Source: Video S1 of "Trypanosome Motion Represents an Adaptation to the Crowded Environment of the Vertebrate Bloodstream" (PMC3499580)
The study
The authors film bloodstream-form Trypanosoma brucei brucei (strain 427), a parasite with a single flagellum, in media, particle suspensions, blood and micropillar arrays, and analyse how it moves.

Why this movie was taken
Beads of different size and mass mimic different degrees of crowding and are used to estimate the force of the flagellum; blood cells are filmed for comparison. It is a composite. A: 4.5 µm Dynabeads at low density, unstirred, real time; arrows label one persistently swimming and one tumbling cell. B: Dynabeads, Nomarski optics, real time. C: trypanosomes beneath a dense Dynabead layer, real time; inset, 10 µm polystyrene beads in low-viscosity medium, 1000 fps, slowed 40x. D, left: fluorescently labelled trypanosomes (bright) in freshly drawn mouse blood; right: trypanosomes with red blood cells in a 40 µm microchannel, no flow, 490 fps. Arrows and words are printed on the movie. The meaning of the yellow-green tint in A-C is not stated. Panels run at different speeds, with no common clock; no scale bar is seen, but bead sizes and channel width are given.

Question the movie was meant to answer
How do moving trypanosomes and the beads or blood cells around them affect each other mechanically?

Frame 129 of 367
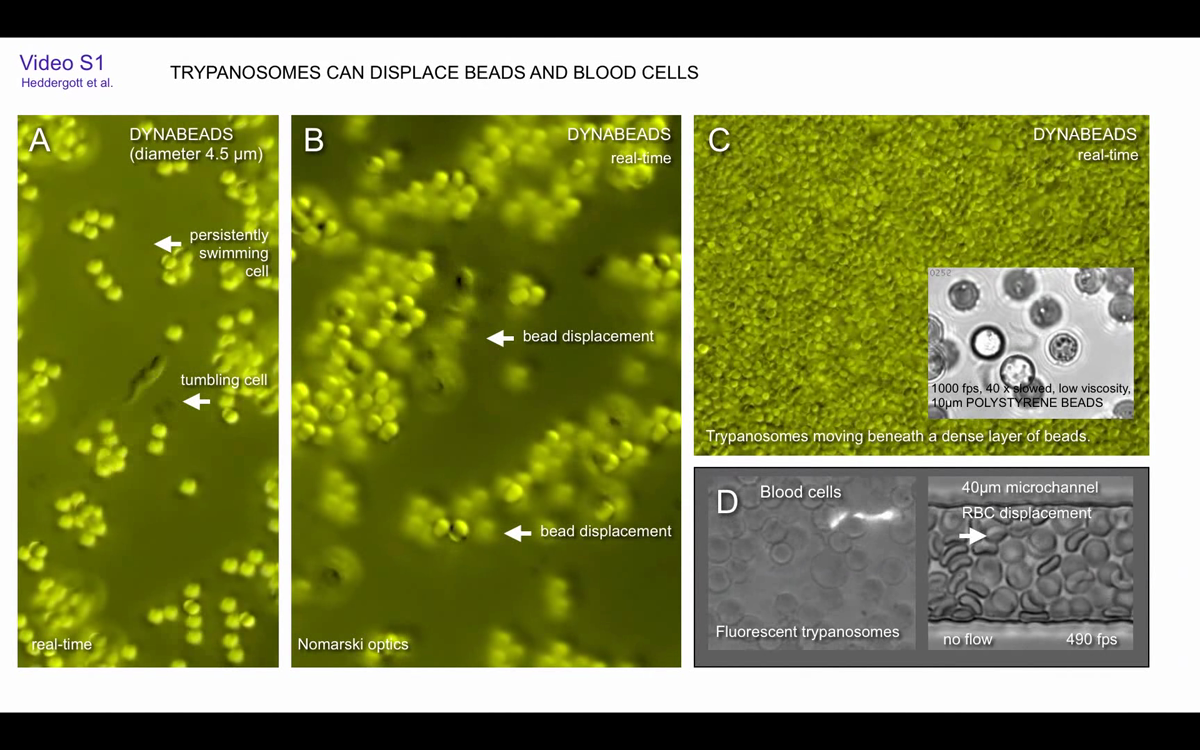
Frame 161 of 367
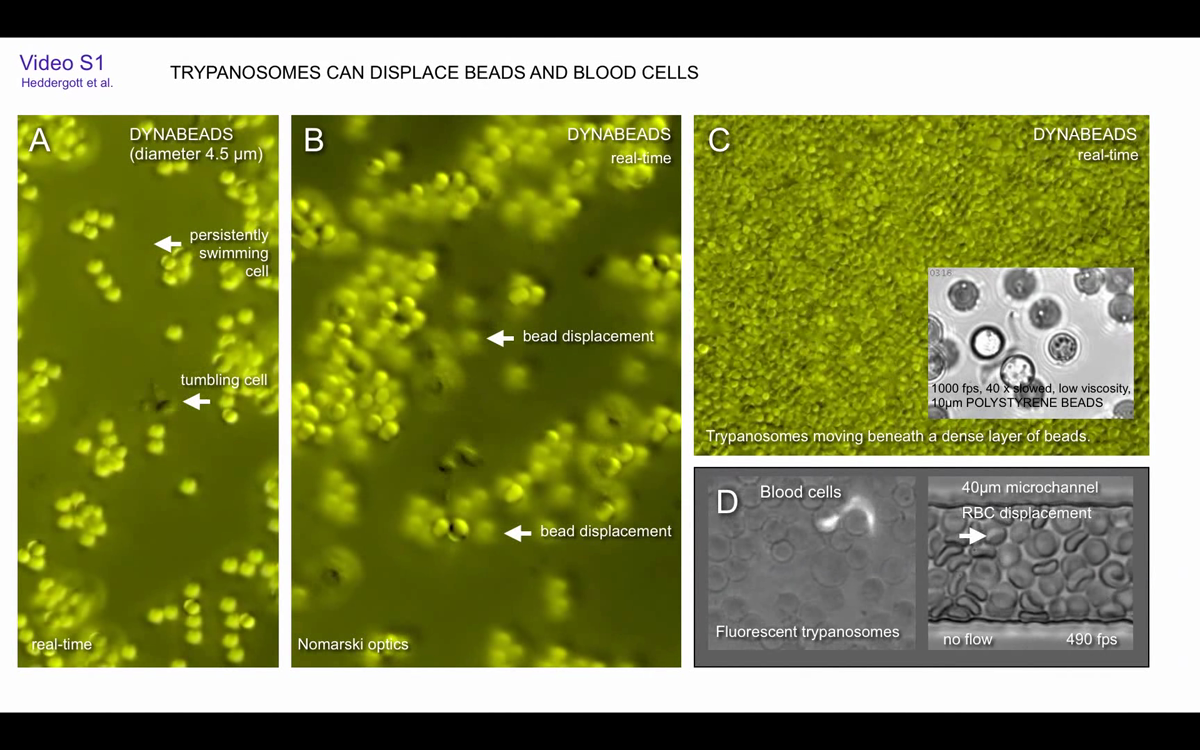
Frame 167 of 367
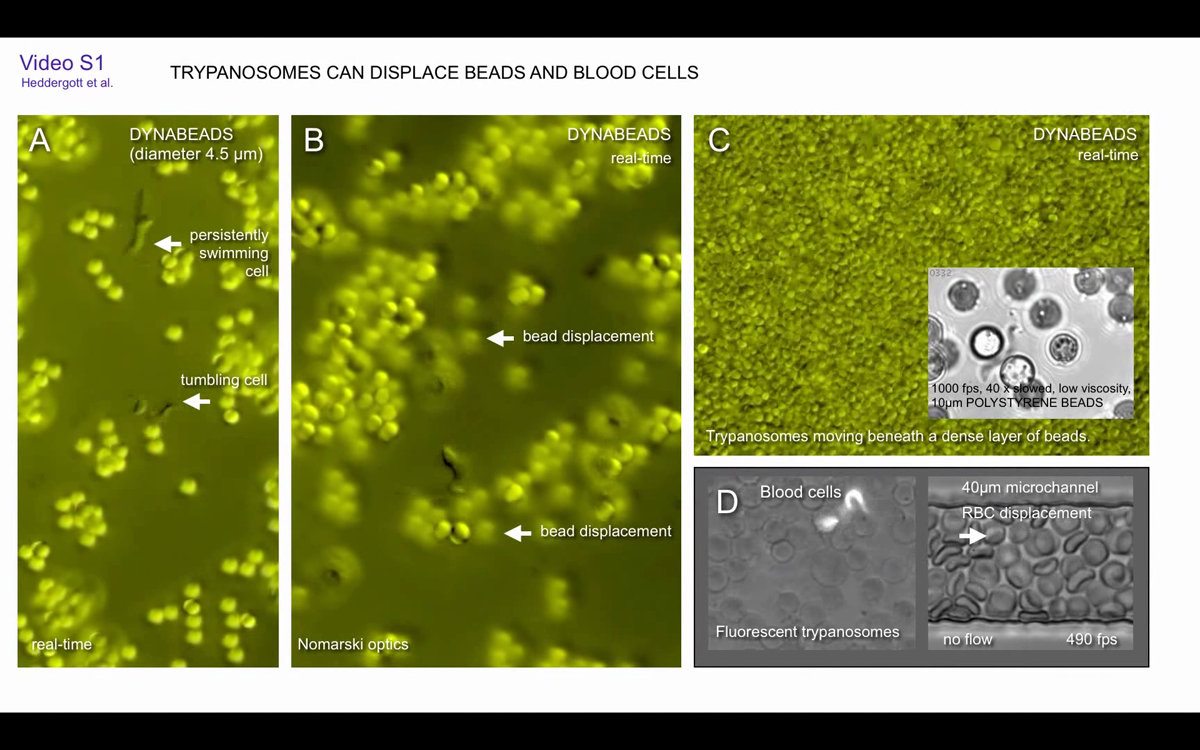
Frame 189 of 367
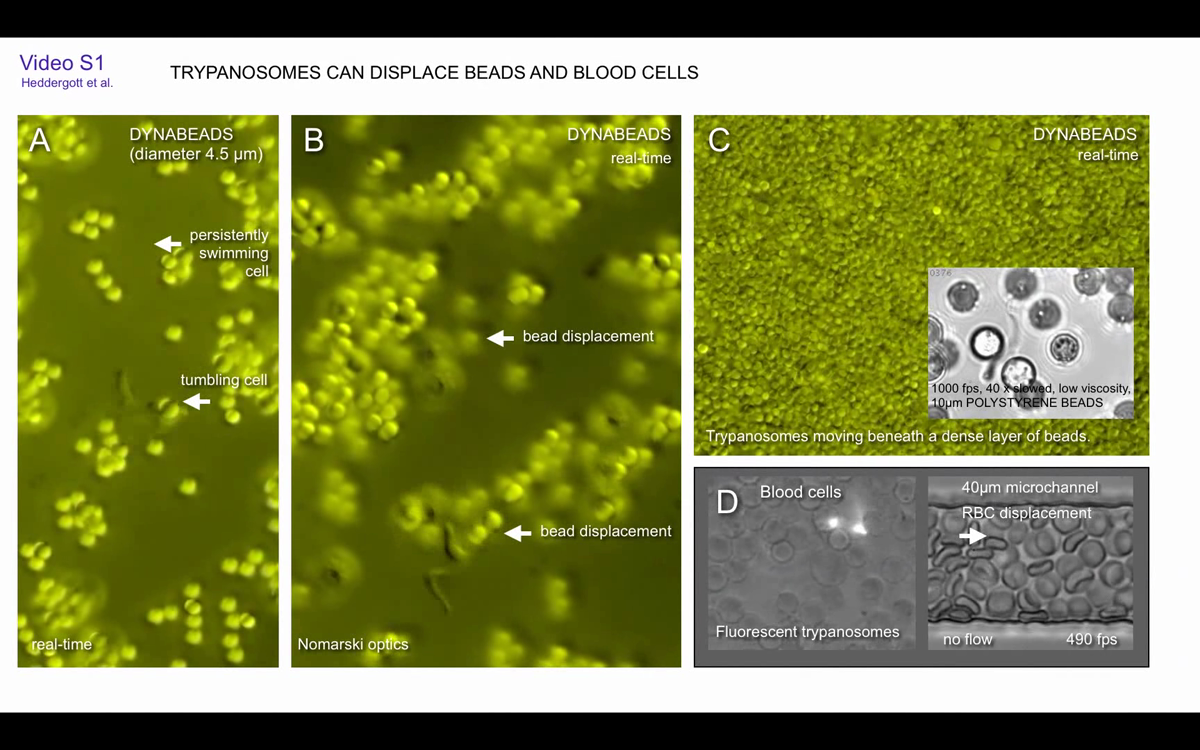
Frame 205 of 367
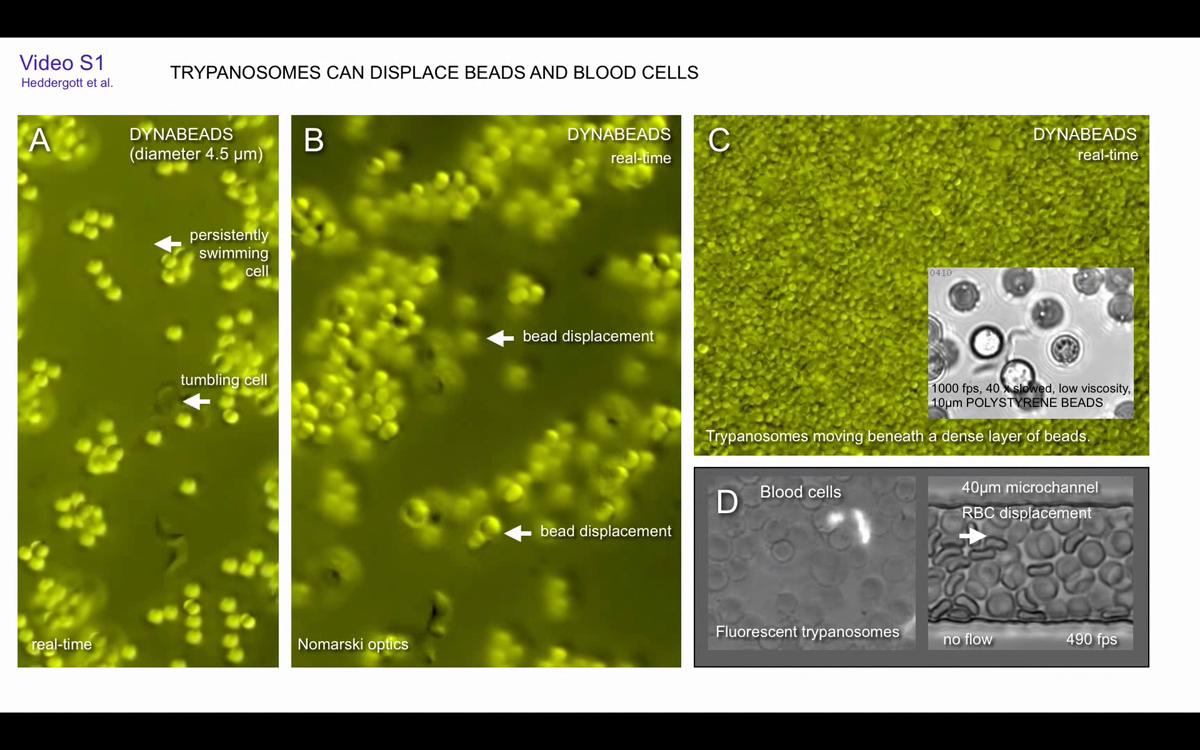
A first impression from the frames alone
One end of the blood parasite stays pinned while the rest sweeps, then releases. Seen: in every sampled frame from 129 to 220, one bright end lies at nearly the same place, within less than half a red-cell diameter. The other arm passes through wave, V, arch, hook, upright arm and V again. By 231-241 that end has left, and the cell extends down a new gap and travels. The notes recorded only poor headway, not a fixed pivot. Because the cell had been moving away from that side, the fixed end is probably the trailing (posterior) end, with the flagellar tip free. Inference: the rear end is wedged between red cells or briefly stuck to a cell or the glass, so beating becomes a pivoting search that ends in a sharp turn. This would be a crowding-caused stall and reorientation distinct from wave-reversal tumbling. It also coincides with the clearest red-cell push (161-189), so anchorage may help the body exert force.

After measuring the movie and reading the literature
Parasite's tail stays put while its front turns
One trypanosome filmed among mouse blood cells stopped twice, its rear end nearly still while its front swept round, and then left in a new direction; whether blood cells held the rear is untested, because one of two free tumbling trypanosomes also kept its rear about as still.

Not tested: whether the rear touches anything, which way the flagellar waves run, and whether dwell depends on cell density. The cause is therefore inference. The observation rests on two stalls of one cell.

A labelled trypanosome in fresh mouse blood enters from the left, stops beside blood cells and leaves downward. On distinct images only, its trailing end advances about one body length during 85-127, then spreads by 5.8 px (0.068 body length) during 138-224, while the other end spreads by 23.6 px with its usual step. The rear then lifts off and follows the front. Drift and repeated frames do not explain this. "Pinned" is too strong: the rear slips back twice, and its largest excursion is about one red-cell diameter, not under half.

The cell stops again at 284-324, its rear in a gap between two blood cells: 0.066 body length, then another turn. This window was chosen after viewing; a wider one gives 0.11, and the front is partly cut off.

Is wedging or sticking needed? The obstacle-free cells of Video S13 divide. With ends measured the same way, the left cell keeps its rear as still (0.07 body length or less) in 13 of 27 overlapping windows; the right cell does so in 0 of 26. With unaveraged tips the left cell also fails (0 of 27). The ratio of rear to front spread is 0.25 in blood and at least 0.30 in every matched free window. A free cell can thus hold its rear as still in absolute terms, yet this rear is quieter relative to its front than in either free cell. That leaves room for loose holding by neighbours. Against it, the rear slides, the cell beneath hardly shifts when it leaves, and in Video S11 a cell crowded by pillars swims backward without a visible pivot.

The source paper attributes halts, hooks and turns to reversed beats, and Video S12 shows, by eye, a free cell halting, hooking and turning. I judge an ordinary pause-and-turn most likely (50%), loose wedging next (30%), adhesion less (12%). That anchoring helps pushing is unsupported: neighbours were displaced while the tail still travelled.

The nearest paper opened, PMC6759355, reports posterior anchoring of a fish trypanosome to blood cells and glass; PMC4752354 reports stops and turns among red cells. What remains new is a description of two stalls in one T. brucei cell.

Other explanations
1. Rear loosely wedged between or under blood cells: about 30%. For: both stalls (2 of 2) have the rear next to blood cells, the second in a visible gap; rear/front ratio below all free windows. Against: in stall 1 the rear overlaps one granular-looking cell rather than a clear slot and slips up to 18 px; in S11 a cell crowded by pillars swims backward with no pivot seen; proximity to cells is expected anywhere in this field.
2. Brief adhesion to a blood cell or glass: about 12%. For: the rear stays over one cell and leaves abruptly; reported for a fish trypanosome. Against: the covered cell shifts only about 2 px as the rear leaves, though match scores are low while it is covered; the rear wanders; the second stall is at different cells.
3. Passing body segments or a vertical fold: about 5%. Against: the end is continuous into and out of the stall. For: blurred, rounded appearance shows some tilt in depth.
4. Drift, repeated frames or display artefact: at most 3%.
'Anchorage helps it push': not supported. A red cell moves at 157-176, but neighbours had already been displaced by 104-119, while the tail travelled. No force was measured.

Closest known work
NEAREST, PMC6759355 (opened): Trypanosoma carassii in freshly drawn carp blood anchors to red cells, leukocytes or glass by its posterior end with the flagellum free; also whip-like turning and backward swimming. Same: still rear beside blood cells, beating front. Differs: fish species and true anchoring; here T. brucei, a slow rather than fixed rear, release and turn.
PMC4752354 (opened): trypanosomes in blood stop at erythrocytes, stop with wave reversal, reorient after a reverse beat. Same: stall and turn. Differs: no still-rear pivot in the passages read.
PMC3499580 (source, opened): halt, reversal and turn in free T. brucei.
Not opened: PMC5570225 (tsetse stages), PMC13188907 (bacterial pauses in pores, abstract opening), PMC4884851 (T. vivax adhesion to red cells).
LEFT AS NEW: only the measured description of two such stalls in one T. brucei cell in mouse blood.

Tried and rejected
First comparison with S13 used different end definitions (blob average in panel D, skeleton tip in S13); this favoured panel D, so it was repeated with matched averaging, and the count for the S13 left cell rose from 0 to 13 of 27 windows. Windows overlap and are not independent. S12 tracking failed: ends jumped to printed grid lines, so its 0.13-0.14 L is discarded. Panel A ends unreliable (trace lengths 14-67 px). In a check the tail jumps to the second labelled cell at 330-332, and the free-end readings from 327 sit at the left edge. Repeated frames removed; drift at most 1.5 px. S9: rear out of view. Clips differ in time step, so equal image number is not equal time.

